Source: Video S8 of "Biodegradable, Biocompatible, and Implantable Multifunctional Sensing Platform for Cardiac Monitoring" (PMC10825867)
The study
The authors build a flexible array of pressure, pH, lactate and volatile-compound sensors and test it on a 3D-printed silicone heart and on 3D-printed patches containing living cardiac cells. For the patches, human induced pluripotent stem cells, generated from omental (abdominal fat) stromal cells, are differentiated into cardiomyocytes, mixed at 50 million cells per mL with a hydrogel made from decellularized matrix, printed and kept in culture medium.

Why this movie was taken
It is one of two movies used to check the cardiac cells of the patch before sensor tests. It appears to be a single-panel, transmitted-light colour view with no fluorescent marker; the dark corners look like the edge of a round microscope field. No drug or stimulus is mentioned. Whether the cells are in a printed patch or in a dish, their age, the magnification, scale and frame interval are not stated.

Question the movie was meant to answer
Do the cells show any movement of their own and, if so, where in the field and with what pattern over time?

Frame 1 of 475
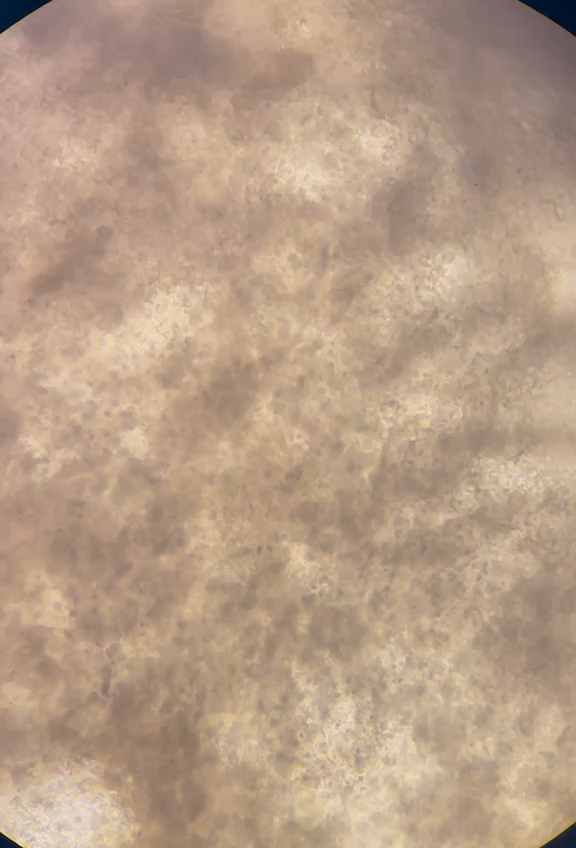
The cells here should be human cardiomyocytes derived from induced pluripotent stem cells, packed into a thick, uneven mass. Light passes easily through some places and is absorbed or scattered in others, so the pale, finely granular areas are probably thinner tissue and the dark patches and bands thicker or denser cell layers. Small rounded, cell-sized bodies crowd most of the field with few clear gaps, which fits dense culture or a cell-laden hydrogel; without labels I cannot separate cardiomyocytes from stromal-like cells, debris or matrix.

From other work, such cardiomyocytes can beat without a stimulus: immature pacemaker-like currents depolarize the membrane, calcium enters and releases more from the sarcoplasmic reticulum, and sarcomeres shorten. Gap junctions spread the excitation, while adhesions and matrix pass the pull to neighbours, including passive ones. The movie asks whether such beating occurs here, and whether it is local or shared, regular or irregular.

One still frame cannot show whether the tissue is contracted or relaxed, so this is only a positional reference. The oblique bands across the field may be folds or aligned tissue, but no sarcomeres are resolved. Contraction should appear as repeated displacement that returns to this arrangement; drift or refocusing would shift the whole field together.

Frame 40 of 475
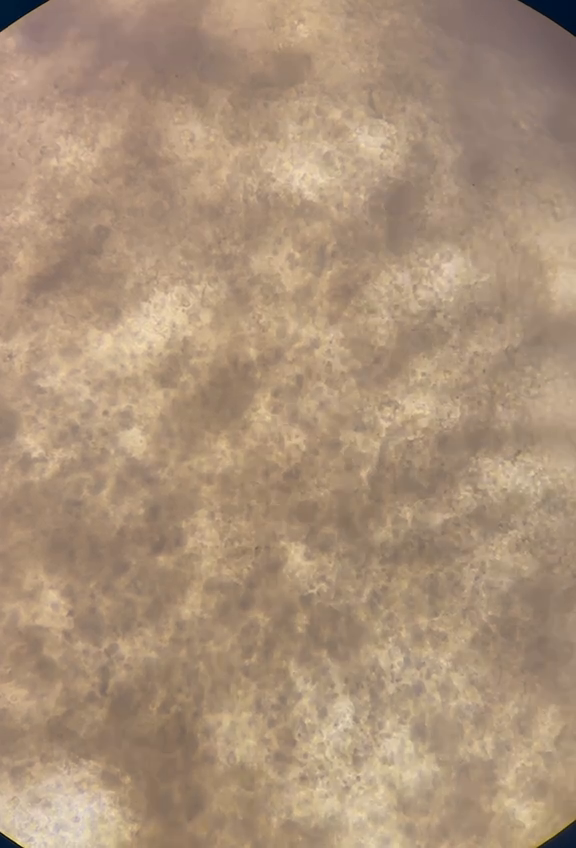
The tissue makes no contraction I can identify over this interval, but it does not stay perfectly still. Around frames 10 to 20 the whole mass slides slightly toward the top of the field, by less than one cell-body width, and by about frame 33 it has slid back. Thick bands, thin pale areas and crowded cell bodies all move by the same amount, so neighbouring cells are neither drawn together nor spread apart. Cardiomyocytes shortening in view should change that spacing.

The edge of the microscope field does not follow, so the tissue moved relative to the optics. It may have been towed passively by contraction outside the field, or the dish may have shifted; the frames cannot separate these. No cells migrate and the matrix does not compact lastingly.

This does not show that the cardiomyocytes are inactive. They may be between beats, with membranes depolarizing slowly toward the next action potential, and with no stated frame interval I cannot time this pause.

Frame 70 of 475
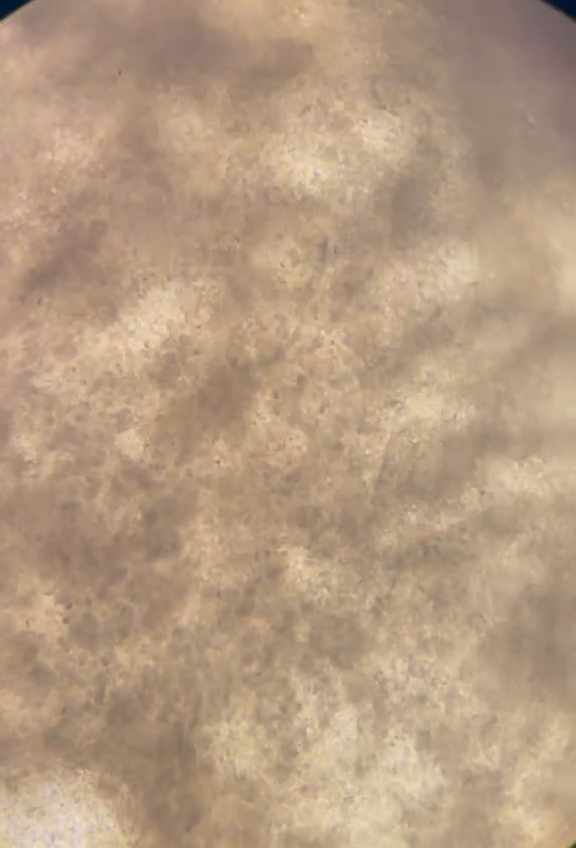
The cardiomyocyte mass still shows no beat I can identify. Until shortly before frame 60 the thick bands, pale thin areas and cell bodies hold their positions. The tissue then slides slightly toward the top of the field, but spacing between neighbouring cells changes only as it would under magnification, so nothing in view is shortening.

The abrupt change at the end is optical. Cell outlines soften, especially on the right, and the tissue appears to spread outward, almost equally along both axes of the field. The edge of the microscope field enlarges with it, in small steps from about frame 60, and cells cannot move that edge, so this is a camera zoom or refocus. Contracting cardiomyocytes would bring landmarks closer rather than spread them evenly.

The cells are therefore mechanically quiet in this plane, either between beats or not beating. Neither excitation nor its spread between cells can be inferred.

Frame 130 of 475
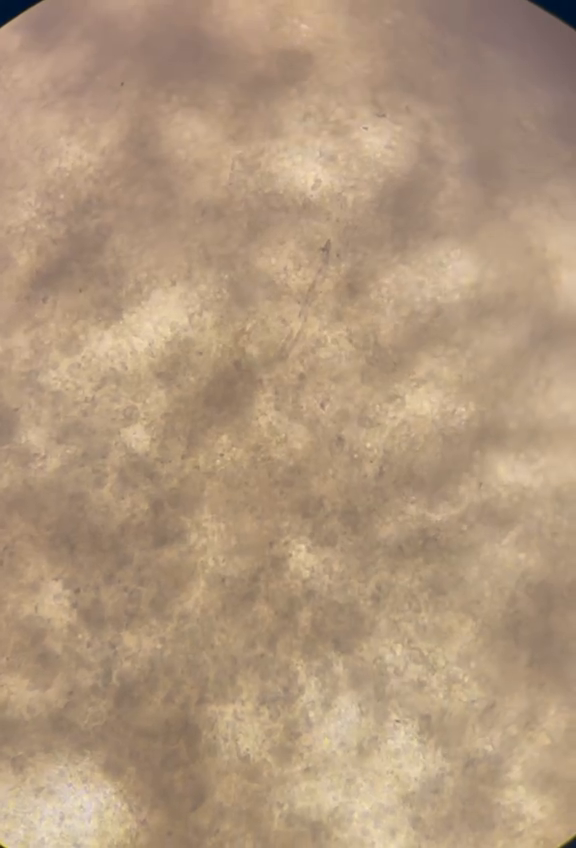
The cardiomyocytes contract together, making the first clear beat. The mass rests through frame 117, once an early step in camera zoom has settled. Then tissue on the right, around the fold-like line, begins to shorten at about frame 119. Left and lower tissue follow within roughly two to four frames, and by about frame 127 the visible area has lost nearly 5%. Cells in the lower field are pulled toward the top and right by roughly two to four cell-body widths, while those near the top move far less. The edge of the microscope field stays still, so this is shortening within the tissue and not camera movement.

Local shortening is strongest near the fold, about 7% of area, although displacement is largest in the lower tissue; much of that tissue is probably dragged. Calcium-driven sarcomere shortening is the likely motor, unseen here.

A thin thread with a dark end comes into focus above the centre as the mass contracts. Thickening or lifting probably carries this cell or fibre into the focal plane. By frame 130 the tissue has started to relax.

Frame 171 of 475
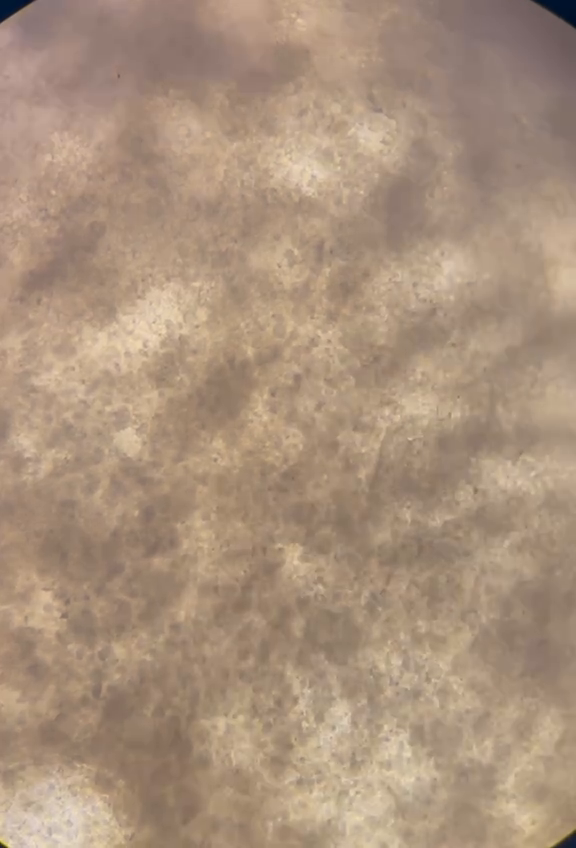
The cardiomyocyte mass finishes relaxing from its beat and then rests. Still partly shortened at frame 130, the tissue springs back: the cell bodies regain most of their spacing by about frame 139, and the lower cells slip back away from the top of the field. The thread above the centre fades over the same frames as the layer of crowded, rounded bodies returns, so its appearance was tied to the contracted state and it neither grew nor retracted.

Relaxation from peak to about nine-tenths complete takes roughly 12 frames, longer than the 7 or so taken to shorten. At an assumed 30 frames per second that is about 0.4 seconds against 0.23. Engineered human heart tissue in other work reaches its peak in about 170 ms and relaxes in about 240 ms (PMC10828555), so this tissue would be somewhat slower. Calcium removal lets the sarcomeres release, and the stretched matrix probably helps the recoil.

Afterwards the cells around the fold and in the pale lower tissue keep their spacing, apart from slow drift shared with the field edge, as expected of a pause between beats.

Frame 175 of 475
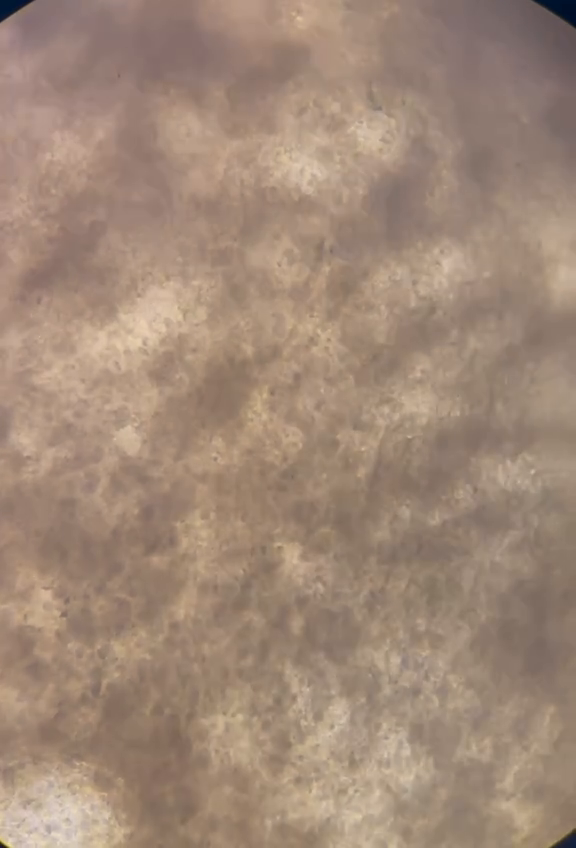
The cardiomyocyte mass does not beat here. The dense lower-right region darkens and cell bodies in the pale lower tissue lose definition over a few frames, but neighbouring landmarks keep their spacing. In the beat before frame 130, four frames were enough for visible shortening once it began, and the lower cells were pulled well past their neighbours near the top. Neither happens now: the whole mass only slides slightly toward the top of the field, all parts by a similar small amount.

The thread above the centre also stays out of focus, with only its blurred dark end visible, so the tissue has not risen or thickened as it did during the beat. Broad darkening with loss of detail fits a camera exposure and focus adjustment better than a mechanical event in the cells.

The cells are probably in the relaxed interval between action potentials. The slight slide may be passive movement of the tissue or dish.

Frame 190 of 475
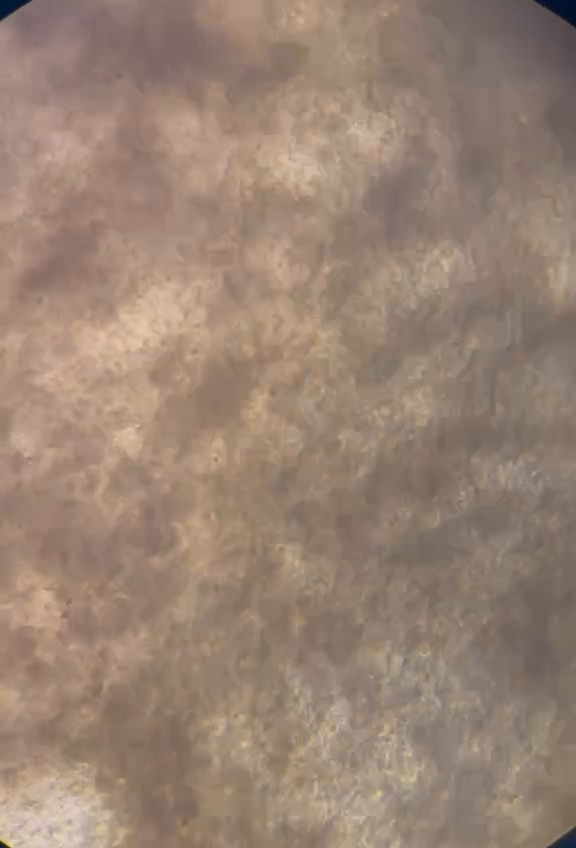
The cardiomyocyte mass remains relaxed. Its cells complete a slight slide toward the top of the field by about frame 180 and slip back by about frame 190, but top and bottom move by nearly the same amount. Neighbouring cells therefore do not approach one another, unlike in the beat before frame 130, when the lower tissue travelled far more than the upper. Contraction outside the view could have towed this field passively, or the dish could have moved.

The fading of cell bodies in the lower left, and the near loss of the fold-like line and the thread's dark end in the last frames, say little about the cells. The image darkens, recovers and darkens again over the same frames, so camera exposure and focus changes, with compression smoothing fine edges, explain the loss.

At 30 frames per second, an assumption, the interval lasts half a second. No wave of shortening passes through it, which fits cardiomyocytes resting between beats; weak shortening in an unfocused layer could still escape notice.

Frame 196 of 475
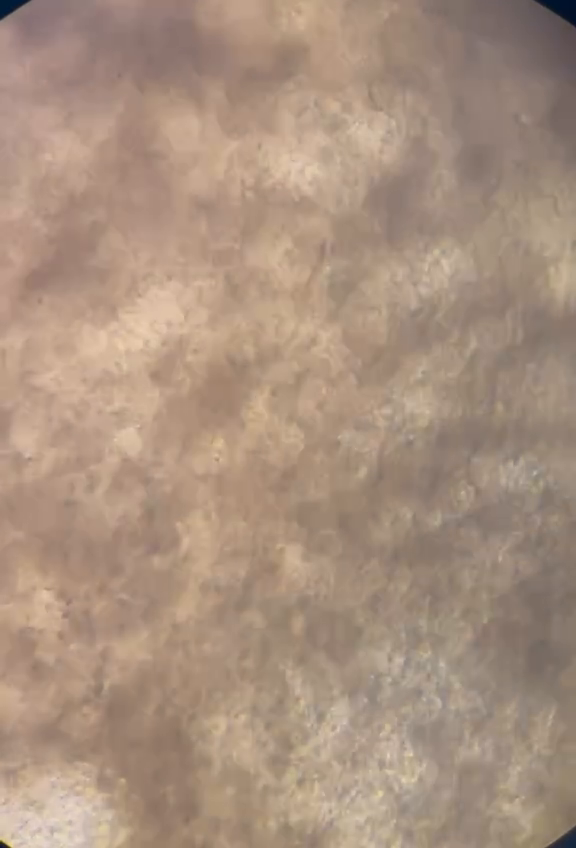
The cardiomyocyte mass stays relaxed, with no shortening in view. Dense bands, bright thin patches and the cell bodies beside them keep their spacing to within a small fraction of a cell, so no group of cells is pulling on its neighbours.

The dark end above the centre regains some contrast, with a blurred streak just below it, but the thread does not come into focus along its length as it did during the beat before frame 130. The tissue has therefore probably not lifted or thickened again. The cells remain soft across most of the field while the view brightens, so the slight change at the dark end is best put down to camera exposure.

This supports the reading that loss of focus by itself is not a sign of contraction here: the earlier beat changed the distances between cells, and this does not. The cardiomyocytes are probably still in diastole, though image quality is now poor enough to hide a weak, local twitch.

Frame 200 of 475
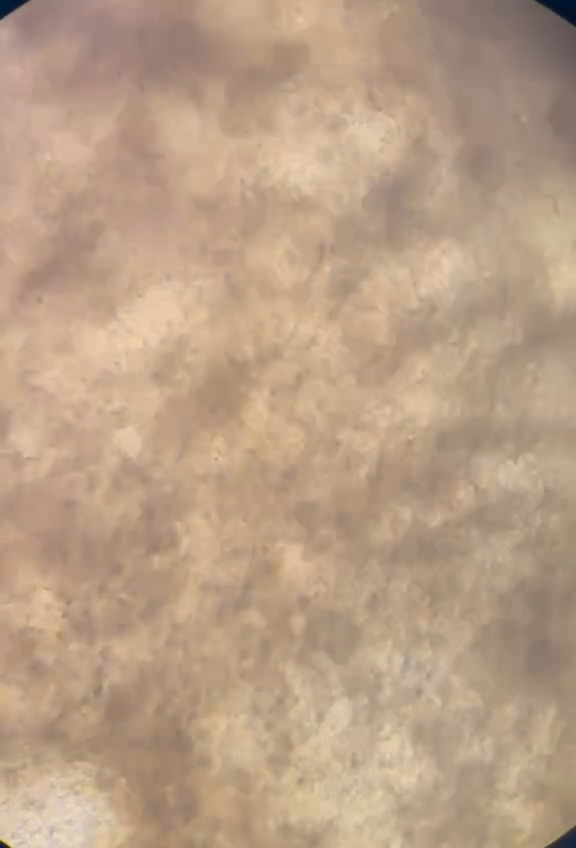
The cardiomyocyte mass still shows no shortening. Cell bodies lose their outlines, most clearly in the right half, but a dark speck, the notched edge of a pale patch and other landmarks hold their positions and spacing. Neighbouring cells neither draw together nor spring apart.

At an assumed 30 frames per second this takes just over a tenth of a second, fast enough for part of a cardiac twitch. In the beat before frame 130, however, the right-hand tissue had already shortened visibly within two or three frames of its start and dragged the lower cells with it. Nothing comparable happens here, and the blurred streak below the dark end above the centre fades without the thread ever becoming distinct.

The field brightens broadly with the blur, so camera exposure and loss of image detail explain the change. The cells are probably still resting; movement purely in depth, or in a layer out of focus, cannot be excluded.

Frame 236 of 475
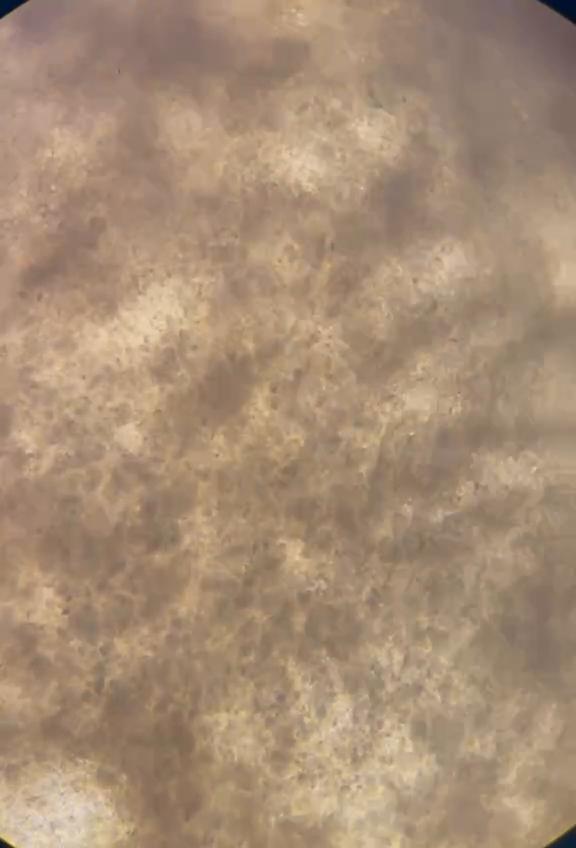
The cardiomyocyte mass rests in its relaxed arrangement as the crowded, rounded bodies become distinct again. Outlines recover over roughly the first dozen frames, ending in an abrupt step near frame 212 that restores cell detail without moving the cells. The small bodies in the pale lower region, including the ring-shaped one, keep their spacing throughout. The recovery is therefore not the relaxation phase of a twitch: the cells had not drawn together beforehand, so they had nothing to release.

Late in the interval, from about frame 225, the whole mass slides slightly toward the top of the field, by less than one cell-body width, while the field edge stays almost still. Upper and lower cells move alike, so tissue or dish movement driven from outside the view explains this better than shortening here.

At an assumed 30 frames per second the cells have now been quiet for over three seconds since the beat before frame 130. Immature pacemaking with long diastolic pauses is a reasonable explanation, as is excitation that fails to reach this region.

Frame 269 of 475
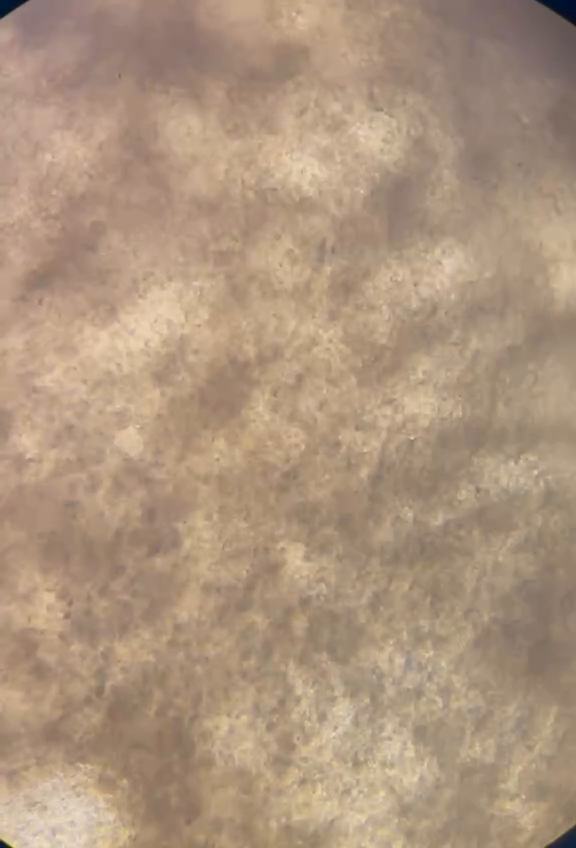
The cardiomyocyte mass stays mechanically quiet. The whole tissue slides back away from the top of the field, reversing by about frame 255 the slight shift that began before frame 236. Top and bottom move almost equally, so neighbouring cells keep their spacing and no shortening occurs in view. Near the end the landmarks also drift a little to the right together.

The microscope field edge moves much less than the tissue, so the tissue or its dish moved relative to the optics. A pull from contracting tissue outside the field would look like this, but so would a small disturbance of the dish. Softer outlines and tone changes in the lower left do not alter the spacing and say nothing about the cells.

At an assumed 30 frames per second this is just over a second without a beat. The single contraction before frame 130 shows that the cells can shorten strongly together, so the long silence points to slow or irregular triggering, or failed spread of excitation, more than to cells too weak to move their matrix.

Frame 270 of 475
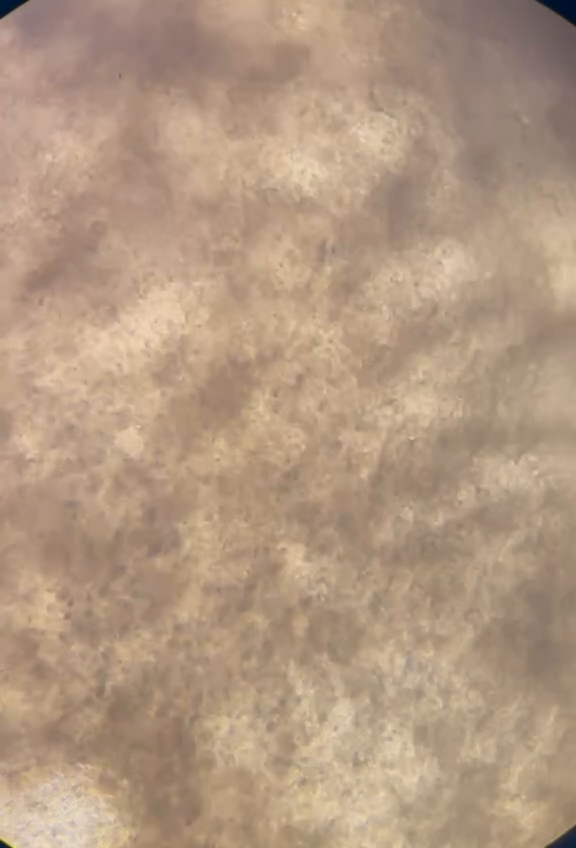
The cardiomyocyte mass shows no shortening I can identify in this single-frame step, although cell outlines in the lower-right tissue soften abruptly. The ring-shaped body there, the pale clump to its left and the edge of the dense region keep nearly the same spacing, so neighbouring cells are not drawn toward a contracting spot. The thick bands elsewhere also stay in place.

If filming was at 30 frames per second, still only an assumption, this step lasts about 33 milliseconds. In other stem-cell-derived cardiomyocytes, shortening usually takes longer than that to reach its peak, so a twitch should build over several frames and then relax. A one-step loss of fine detail, with a slight brightening and tone shift, fits a camera or video-compression refresh better. The start of a vertical lift in this thick tissue remains possible, but only a progressive displacement and recoil in the next frames would support it.

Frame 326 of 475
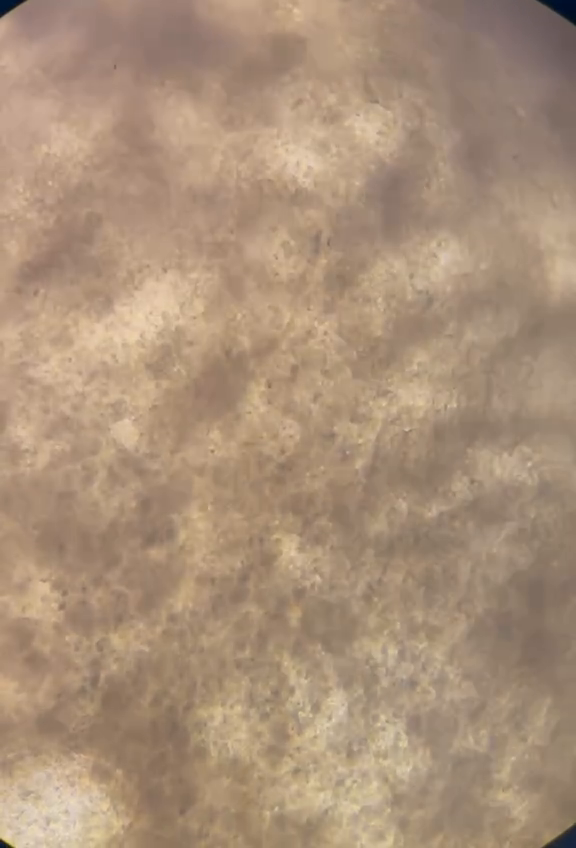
The cardiomyocytes contract together again, a second beat that repeats the one before frame 130. Tissue around the fold-like line on the right begins to shorten at about frame 285. The centre, left and lower tissue follow within two to four frames, and by about frame 293 the visible area has again lost nearly 5%. The lower cells are dragged toward the top of the field by roughly two to four cell-body widths, the upper ones much less, and spacing recovers almost fully by about frame 305. The field edge barely moves. The thread above the centre appears and fades with the shortening.

The same place leads in both beats and shortens most, so excitation probably enters this view from the right. Activation and mechanical pull could both produce the delay; no voltage or calcium is recorded.

Peak to peak the beats are about 166 frames apart, or 5.5 seconds at an assumed 30 frames per second, which is slow. After relaxation, from about frame 312, the whole mass slides toward the top again with little change in cell spacing, so this is mostly rigid movement and not another beat.

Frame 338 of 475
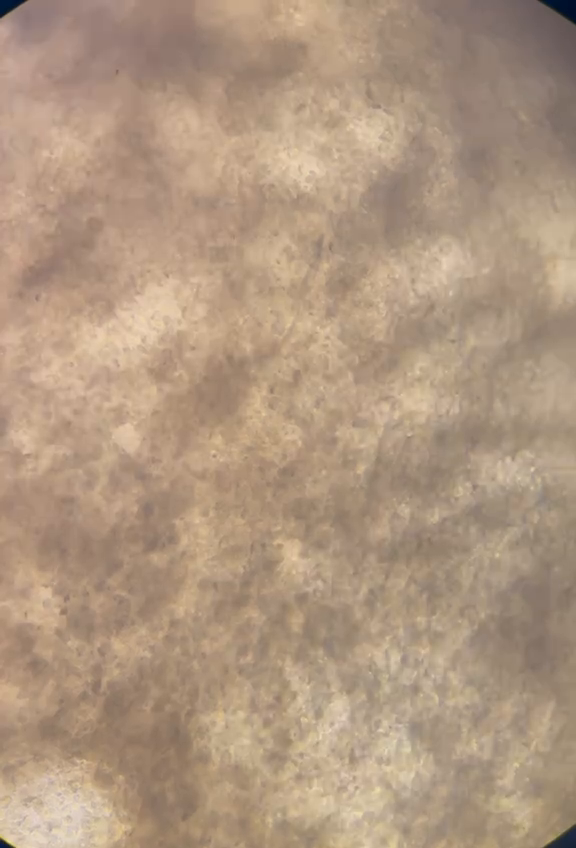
The relaxed cardiomyocyte mass slides back as one piece, with no beat. Bodies beside the fold, the pale patch left of centre and the dark speck near the upper left all move away from the top of the field by similar amounts, undoing much of the shift that followed the second beat. Neighbouring cells keep their spacing almost unchanged, whereas both beats shortened the tissue by nearly 5% of its area.

The thread above the centre does not come into focus: its dark end is visible with a blurred trace below it, as in other quiet stretches. This fits the pattern that the thread sharpens only when the mass contracts. Cell outlines near the fold become slightly crisper around frame 332 without moving.

The tissue moves while the field edge does not follow in this direction, so the sample moved relative to the optics. Elastic settling after a pull from outside the view, or a shift of the dish, could explain it. The second beat is unaffected by this movement, because it changed the distances between cells and this does not.

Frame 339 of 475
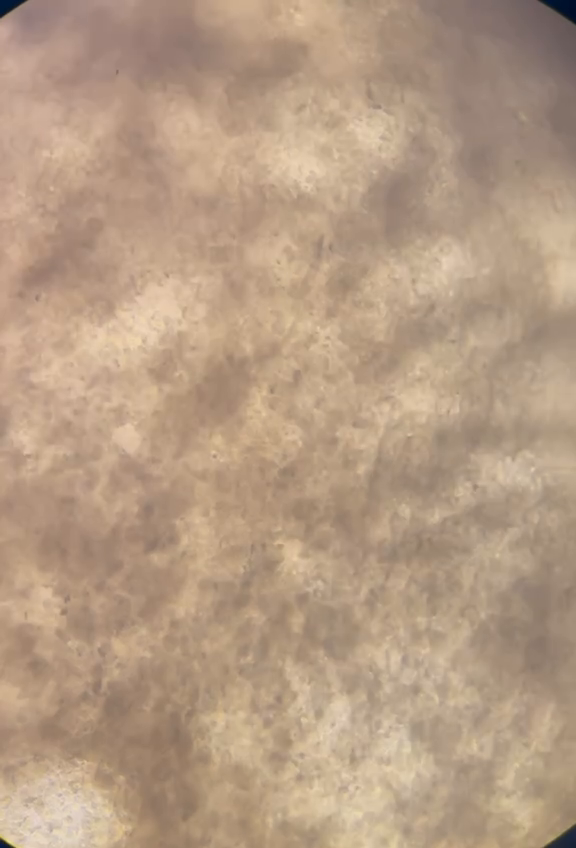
The cardiomyocyte mass shows no shortening or recoil in this single-frame step. Fine cell outlines soften across the pale lower-right tissue, yet the ring-shaped body, a small bright point above it and a bright arc below it keep their spacing. The whole field shifts together by far less than a cell body, so no group of cells is pulling on another.

The faint trace below the dark end above the centre weakens with everything else. It was not the sharp thread seen during the two beats, so its fading is no sign of relaxation.

The two beats took about seven frames to develop, began on the right and moved the lower cells much farther than the upper ones. A one-step loss of detail with fixed landmarks has none of these features and repeats the step at frame 270, so a camera or video-compression refresh explains it. The cells are in the pause after the second beat.

